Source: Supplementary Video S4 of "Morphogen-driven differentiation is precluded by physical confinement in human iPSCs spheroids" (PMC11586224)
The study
The authors grow 3D spheroids from human induced pluripotent stem cells (line Hoik_1) and ask how medium, the morphogen BMP4 and physical confinement in PEG hydrogels affect spheroid shape and germ layer markers.

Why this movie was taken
It is one of four movies comparing free-floating spheroids in different media (E8, KSR with BMP4, E8 with BMP4, KSR alone). This one is KSR (knockout serum replacement medium with bFGF and ROCK inhibitor) without BMP4, a control. About 750 single cells were seeded per low-attachment V-bottom well and kept 48 h in E8 before the medium change. Single-panel brightfield, 10x objective, no fluorescent marker. The methods state one image per hour for 96 h; the file has 95 frames. No clock or scale bar is visible in the frames supplied.

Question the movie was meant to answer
How do the size and outline of a free-floating spheroid behave over time in this medium?

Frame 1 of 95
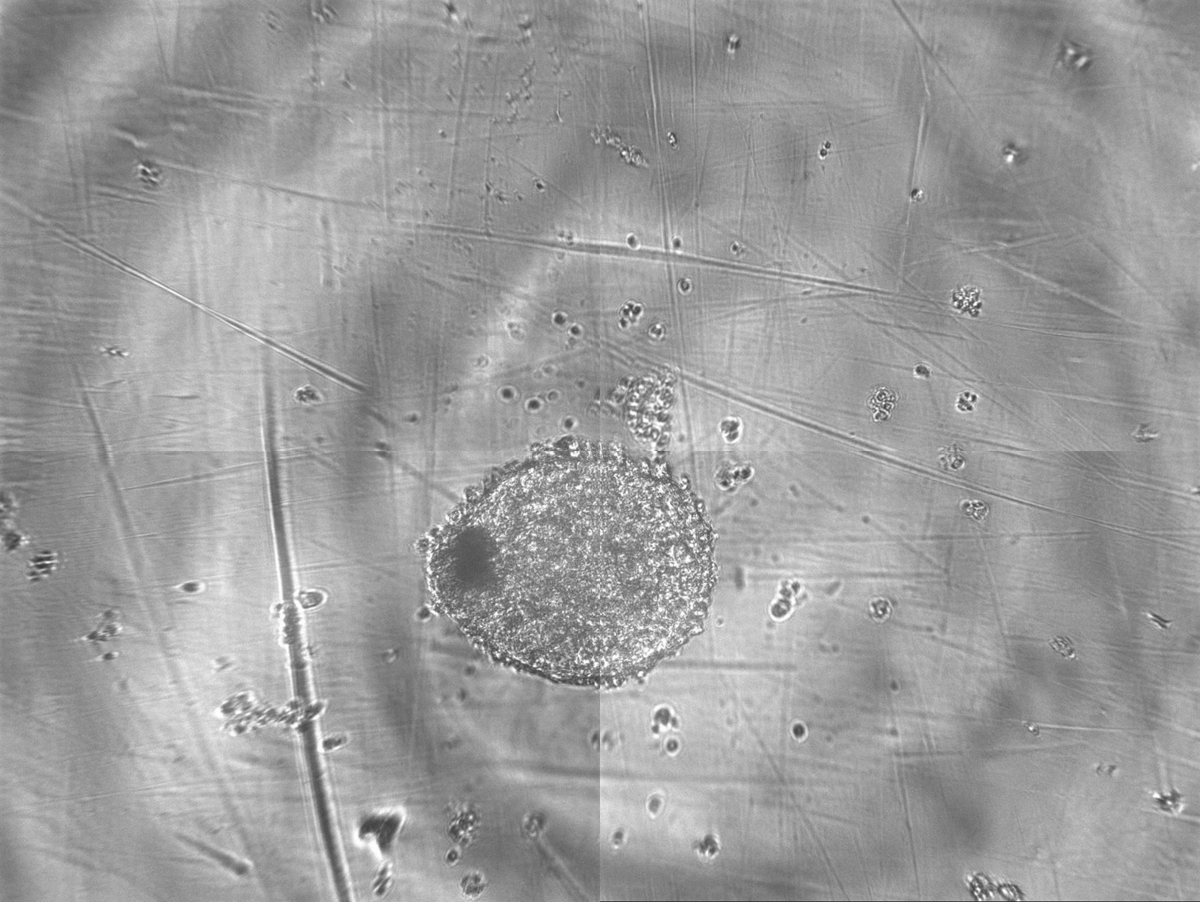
This spheroid is a ball of human pluripotent stem cells that built itself: about 750 single cells sank to the bottom of a low-attachment well and, with nothing to grip, adhered to each other. In pluripotent cells generally, E-cadherin junctions pull neighbours together while cortical actomyosin tension smooths and rounds the aggregate. The ROCK inhibitor in this medium helps dissociated cells survive but lowers that tension, so it could also loosen the surface. bFGF generally supports pluripotency, and BMP4, which can push these cells toward mesoderm or extraembryonic fates, is absent. The movie therefore asks how size and outline change in KSR medium without added BMP4.

After 48 h in E8, the cells have already formed one coherent aggregate, since individual cells cannot be told apart in its interior. The aggregate is not fully rounded: it tapers at one end, beside a dark patch where light is blocked, probably thicker or denser tissue or trapped dead cells; brightfield cannot say which. Rounded cells stud its margin, either loosely attached or being shed. A small cell cluster touches the margin, perhaps a late-joining aggregate or extruded material. Scattered round cells and clumps remain unincorporated, and many are probably dead or dying, though no viability marker tests this.

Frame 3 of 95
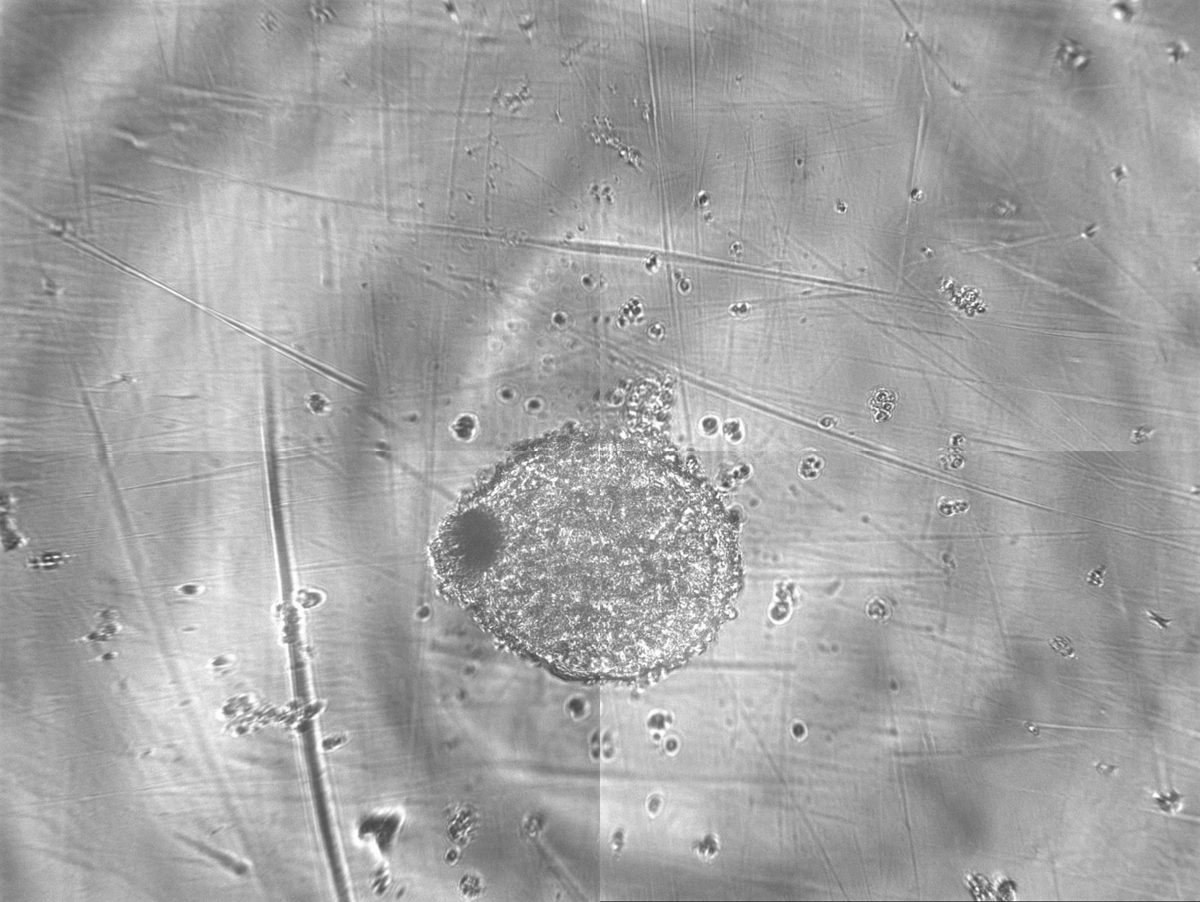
The spheroid is already enlarging, and probably too fast for division alone. Its projected area rises by about 10% in two hours, stepwise through both frames, mainly on the flank away from the dark patch and toward the attached cluster. Human pluripotent cells typically take most of a day to double, so proliferation would account for only a few percent. More likely the aggregate is relaxing and flattening: in other hiPSC aggregates, prolonged ROCK inhibition removes detectable phosphorylated myosin (PMC9687832), and lower tension would let it spread under its own weight. Cell swelling after the medium change or a slight tilt could also contribute, since a two-dimensional outline does not measure volume.

The neighbouring cluster now meets the spheroid along a broader contact, consistent with early fusion as new junctions form, although partial overlap could look similar. The dark patch stays at the tapered end, and the fine streaks that already radiated from it remain, perhaps cells aligned around a dense focus. Rounded cells still stud the margin, and loose cells newly seen nearby have probably drifted in or settled.

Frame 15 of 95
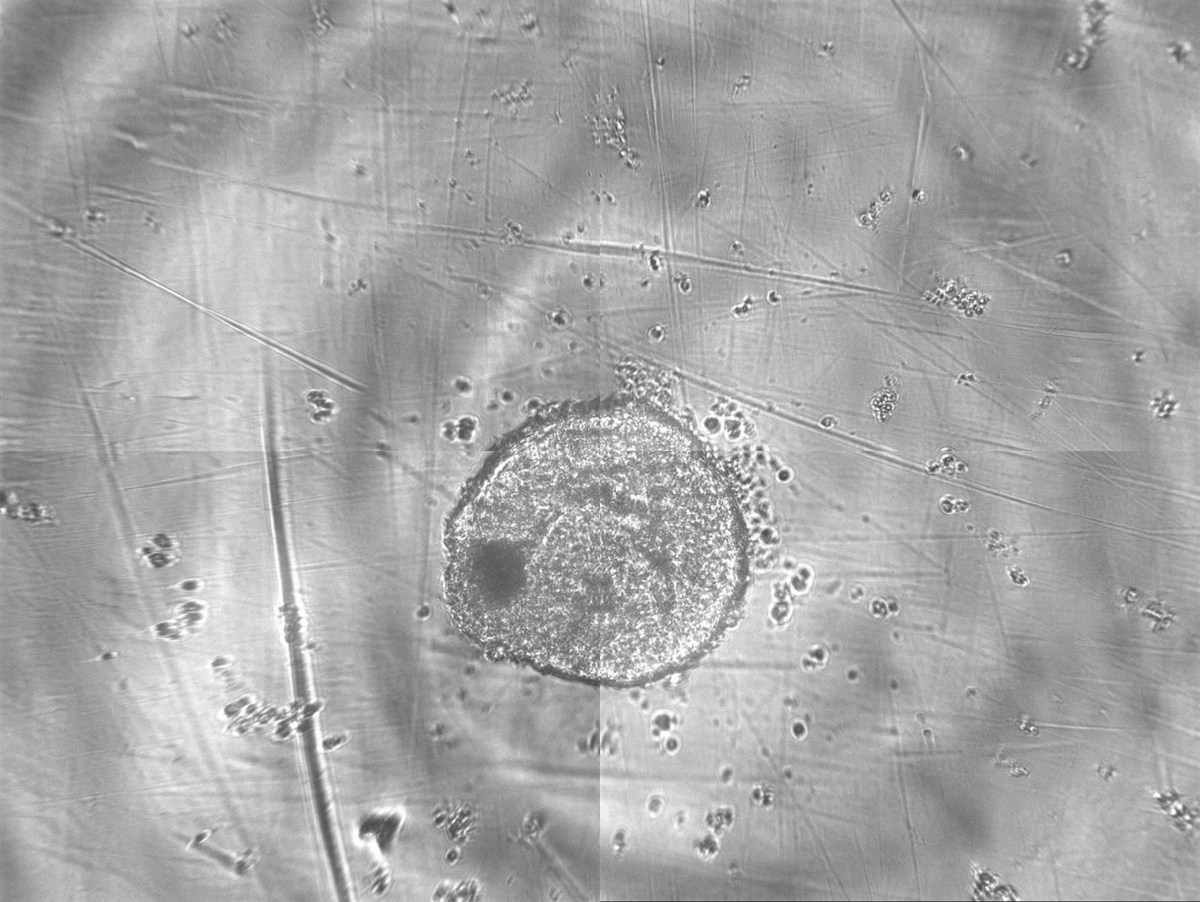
The spheroid is rounding up: over roughly 12 hours the tapered end fills out, and the knobbly margin becomes smoother, bordered by a continuous dark rim. Cell adhesion and cortical tension are probably minimising exposed surface, so enough contractility remains despite ROCK inhibitor. This weakens my earlier idea of passive flattening. The rim may be a compact, epithelium-like outer layer, but a steeper edge would refract light similarly.

Projected area rises only about 10-15%, far slower than in the first two hours. Proliferation could account for this, partly offset by compaction and cell loss.

The dark patch now lies inside the outline and slightly around the flank, suggesting tissue filling in around it plus some rotation of the unanchored spheroid. The neighbouring cluster stays granular outside the rim as the margin advances against it, which argues against the fusion I suggested. More rounded cells gather beside the adjacent flank, either shed or drifted in, and their viability is unknown.

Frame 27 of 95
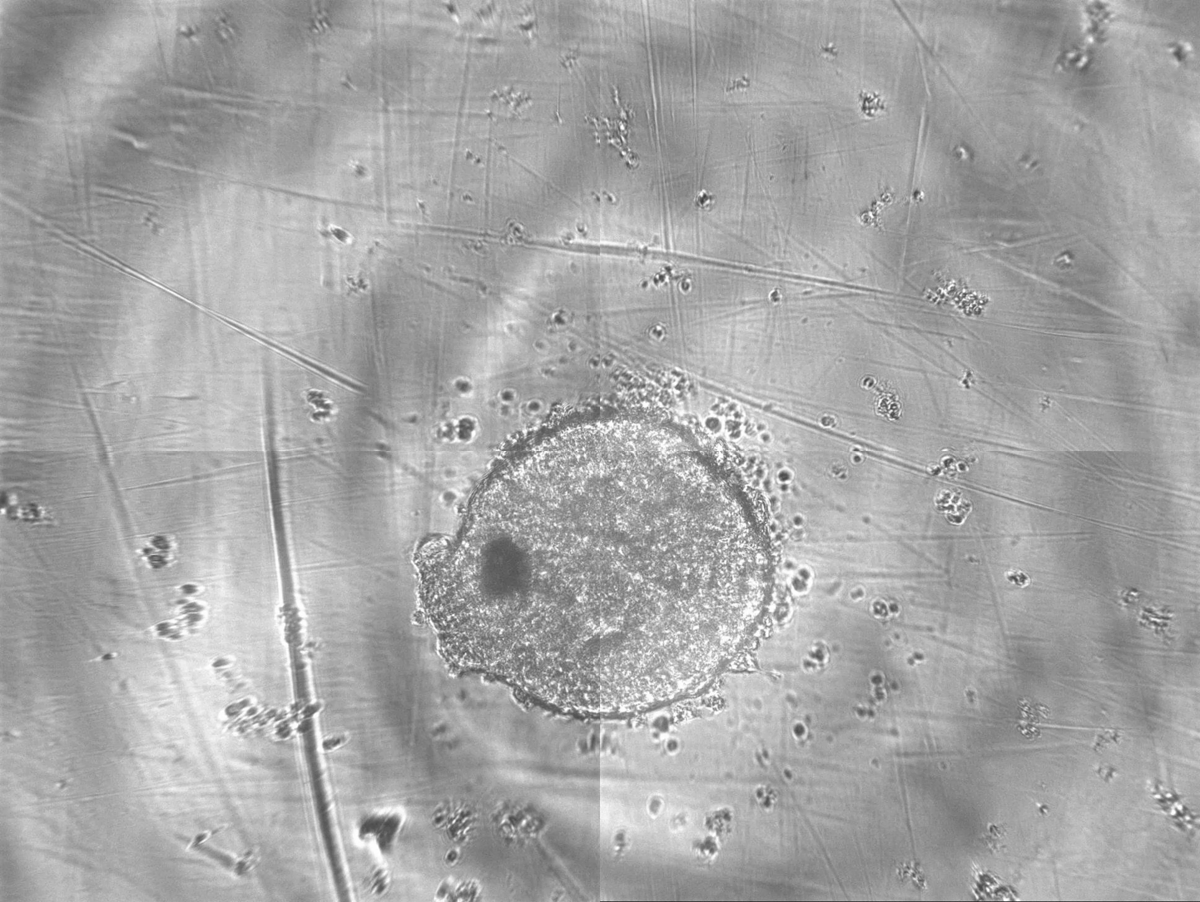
The spheroid is losing its simple rounded form: a lobe grows out of the flank beside the dark patch while the rest of the body stays nearly circular. It begins as a small shoulder about four hours into this 12-hour interval, extends steadily, and ends as a granular bulge set off by a notch. The lobe lacks the dark rim seen elsewhere, so it is probably thinner or less compact. Locally weaker cortical tension, perhaps favoured by ROCK inhibition, could let growing tissue push out there; cells spreading on the well bottom is an alternative. Its shape alone does not show differentiation.

The rounding I described earlier was therefore temporary on this side. The dark patch barely moves, so tissue is extending past it, with no sign of continued rotation.

Projected area rises roughly 20-25%, compatible with proliferation plus some flattening. The neighbouring cluster is spread along the advancing margin but remains outside it, and small ragged tufts now fringe the opposite flank, possibly shed or loosely attached cells.

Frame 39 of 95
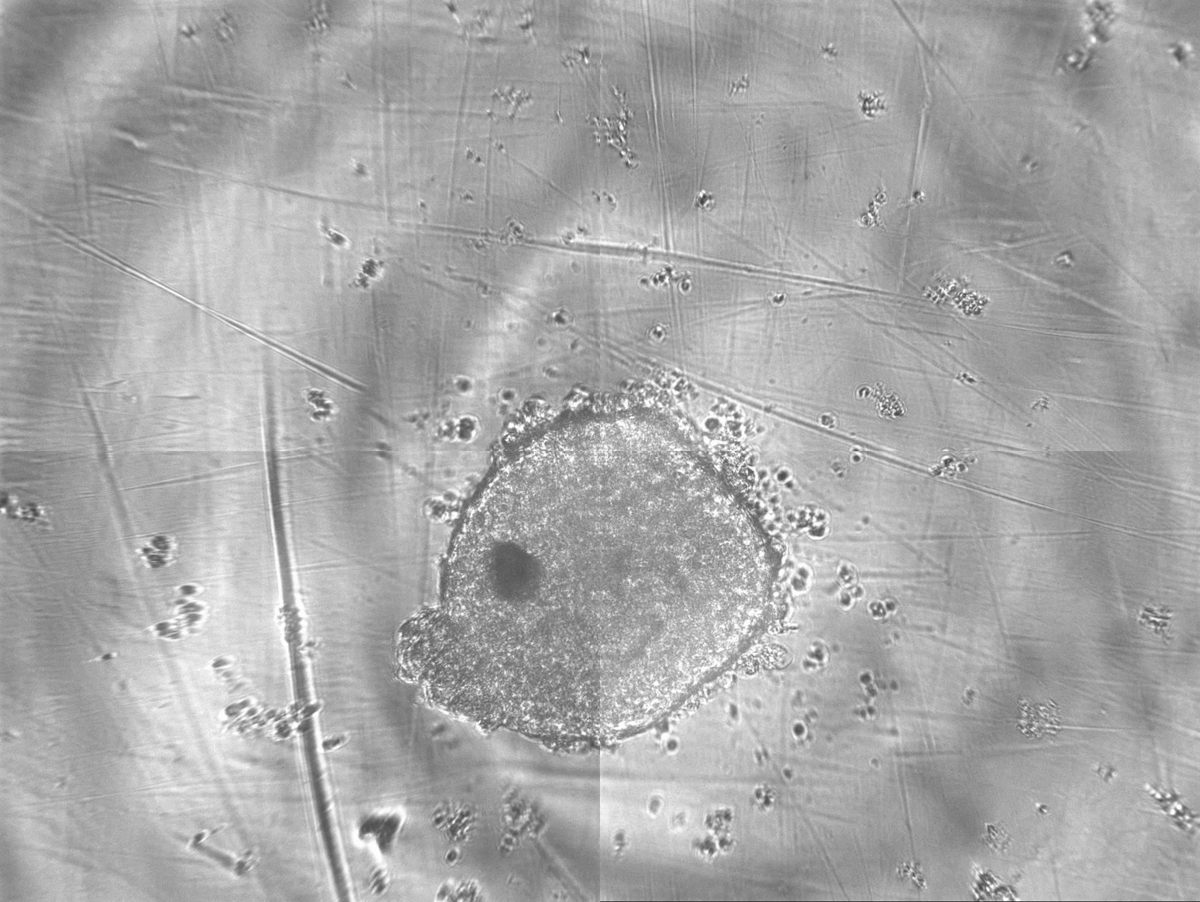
The spheroid's asymmetry is being remodelled rather than smoothed away. The lobe shifts along the flank while the margin beside the dark patch recovers a smooth, dark rim; the notch moves steadily past the patch, fastest early in the interval. The patch moves only slightly, so rigid rotation of the whole aggregate explains this poorly. More likely, cells near the notch compact and pull the edge back in, while tissue farther along keeps pushing outward. The lobe's base has broadened into the body, yet its tip remains knobbly and rimless, consistent with locally weaker tension or cohesion, though neither is measured.

Projected area rises only about 10%, slower than in the previous interval and easily covered by proliferation. The opposite flank flattens into two straighter edges meeting at a blunt corner, so growth or surface tension is probably uneven there too. Rounded cells build up outside the rim, beside the cluster, while the margin there hardly advances; shedding or gathering of loose cells could produce this.

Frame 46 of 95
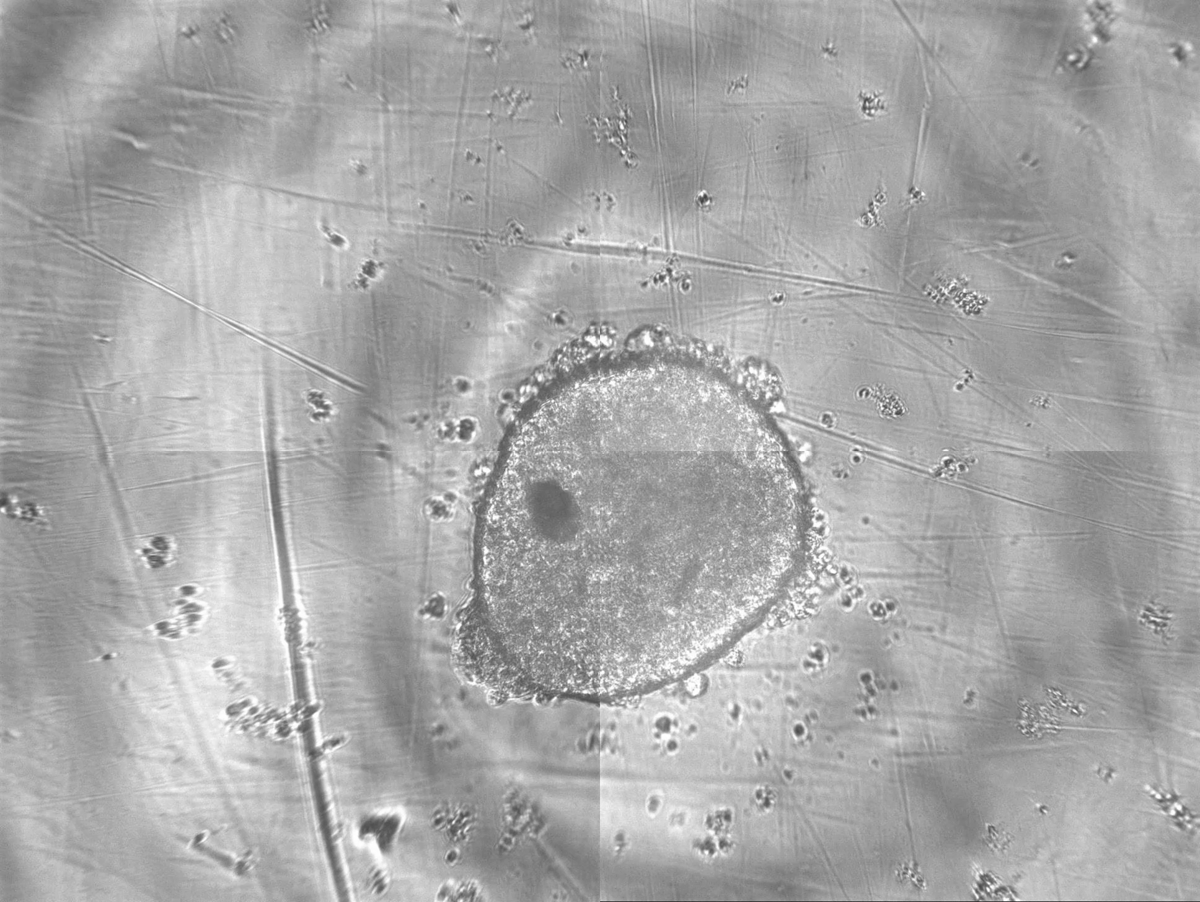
The spheroid is pulling its lobe back in and regaining a compact outline. In the first four or so hours the lobe loses its knobbly tip and the notch becomes shallower. By the end only a small granular cap remains, with a dark rim running across its base. Cells there have probably compacted under renewed surface tension, leaving loose tissue outside, although tilting could also tuck the lobe under the body.

The whole spheroid also moves, drifting gradually and then shifting more abruptly two hours before the end, while loose cells on the well floor stay put. It is therefore not firmly anchored, which weakens my alternative that the lobe was cells spreading on the well. Sliding or rolling in the V-bottom is likelier than active migration. Many rounded cells along the margin beyond the patch travel with it, so they are probably attached.

Projected area stays level or falls slightly, so compaction, tilt or cell loss may be masking proliferation.

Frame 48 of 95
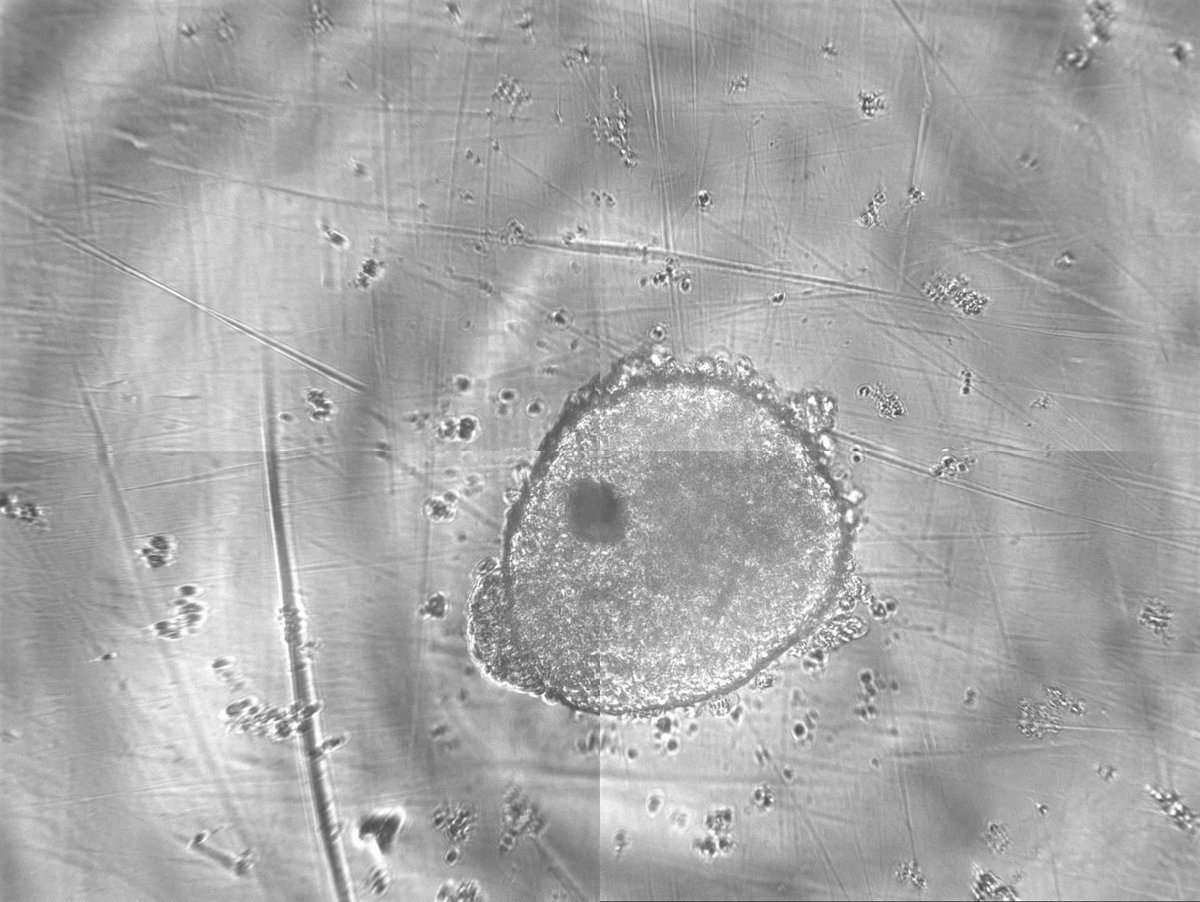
The spheroid is probably rolling as it slides within the well, bringing its lobe back into profile. Over two hours the body shifts away from the lobe side, faster in the second hour, while loose cells on the floor stay put. The lobe's outer edge moves much less than the body, so the small cap becomes a distinct bulge with a notch on the patch side. The dark patch also looks broader and lies slightly farther inside the margin, as a changed viewing angle would produce.

This makes the earlier tilt alternative likelier than my reading that the lobe was compacted and pulled in. The body's rim still crosses the lobe's base, so the two may partly overlap at different heights. Renewed outgrowth, or a lobe lightly held to the floor and trailing behind, remains possible.

Most marginal cell clumps travel with the spheroid, but a few rounded cells remain behind near the patch-side flank, so attachment there is weak. The main body's projected area barely changes, giving no clear sign of growth.

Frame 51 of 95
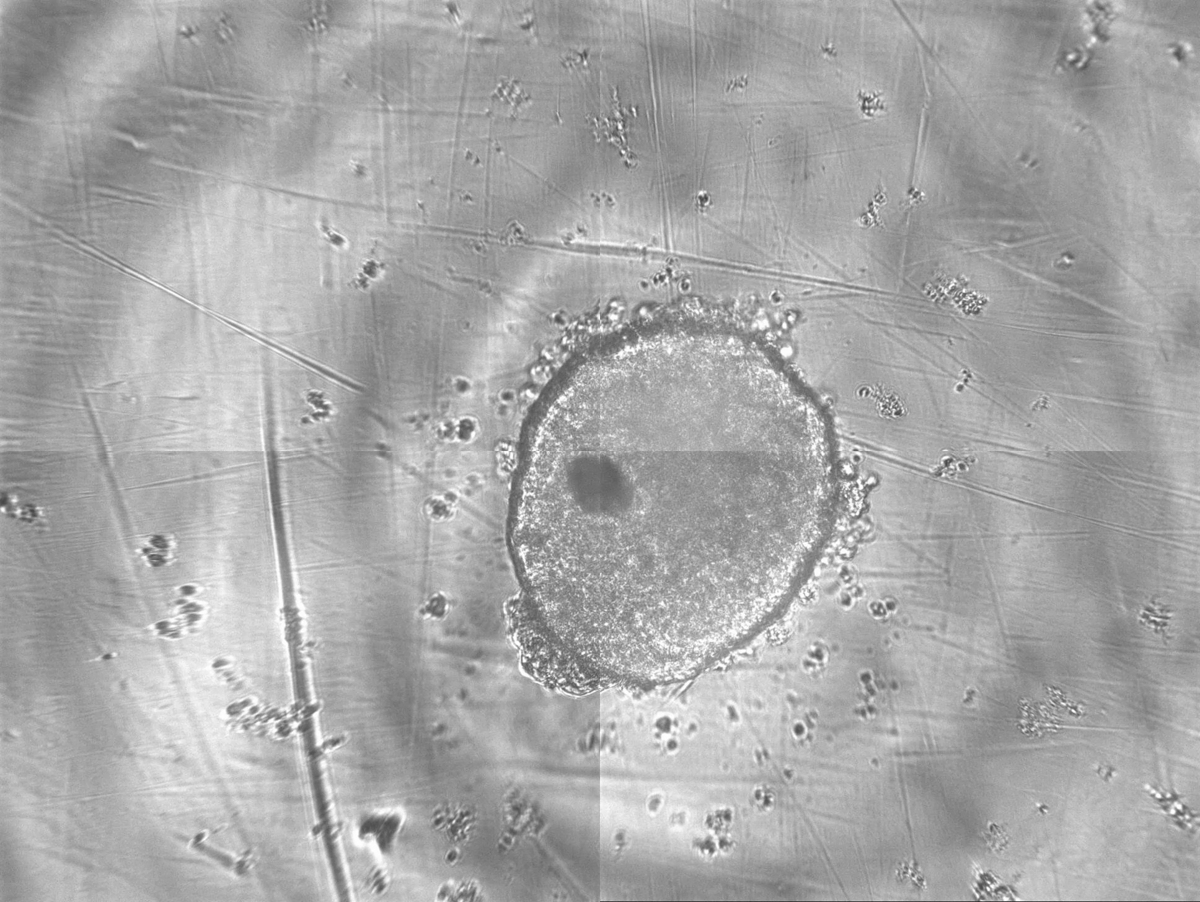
The spheroid is turning as a unit while sliding, probably rolling over the well floor rather than crawling. Over three hours the body moves steadily away from the lobe, while loose floor cells stay put. The lobe and the clumps on the opposite flank all travel around the margin in the same sense, by roughly 15-20 degrees, so they seem to be carried by the tissue. This favours rigid rotation over local remodelling. The patch turns less, so tilt or some internal deformation probably contributes.

The lobe protrudes less and stays rimless, while the body's dark rim becomes thicker and more continuous. The surface may be compacting, but a steeper edge or changed focus would look similar. The body lengthens and narrows slightly, with no clear gain in projected area.

The patch's earlier broadening is weak evidence for tilt, because it straddles an image-stitching seam and briefly appears doubled there. Rounded cells lie exposed where the lower-adhesion flank has withdrawn, probably left behind.

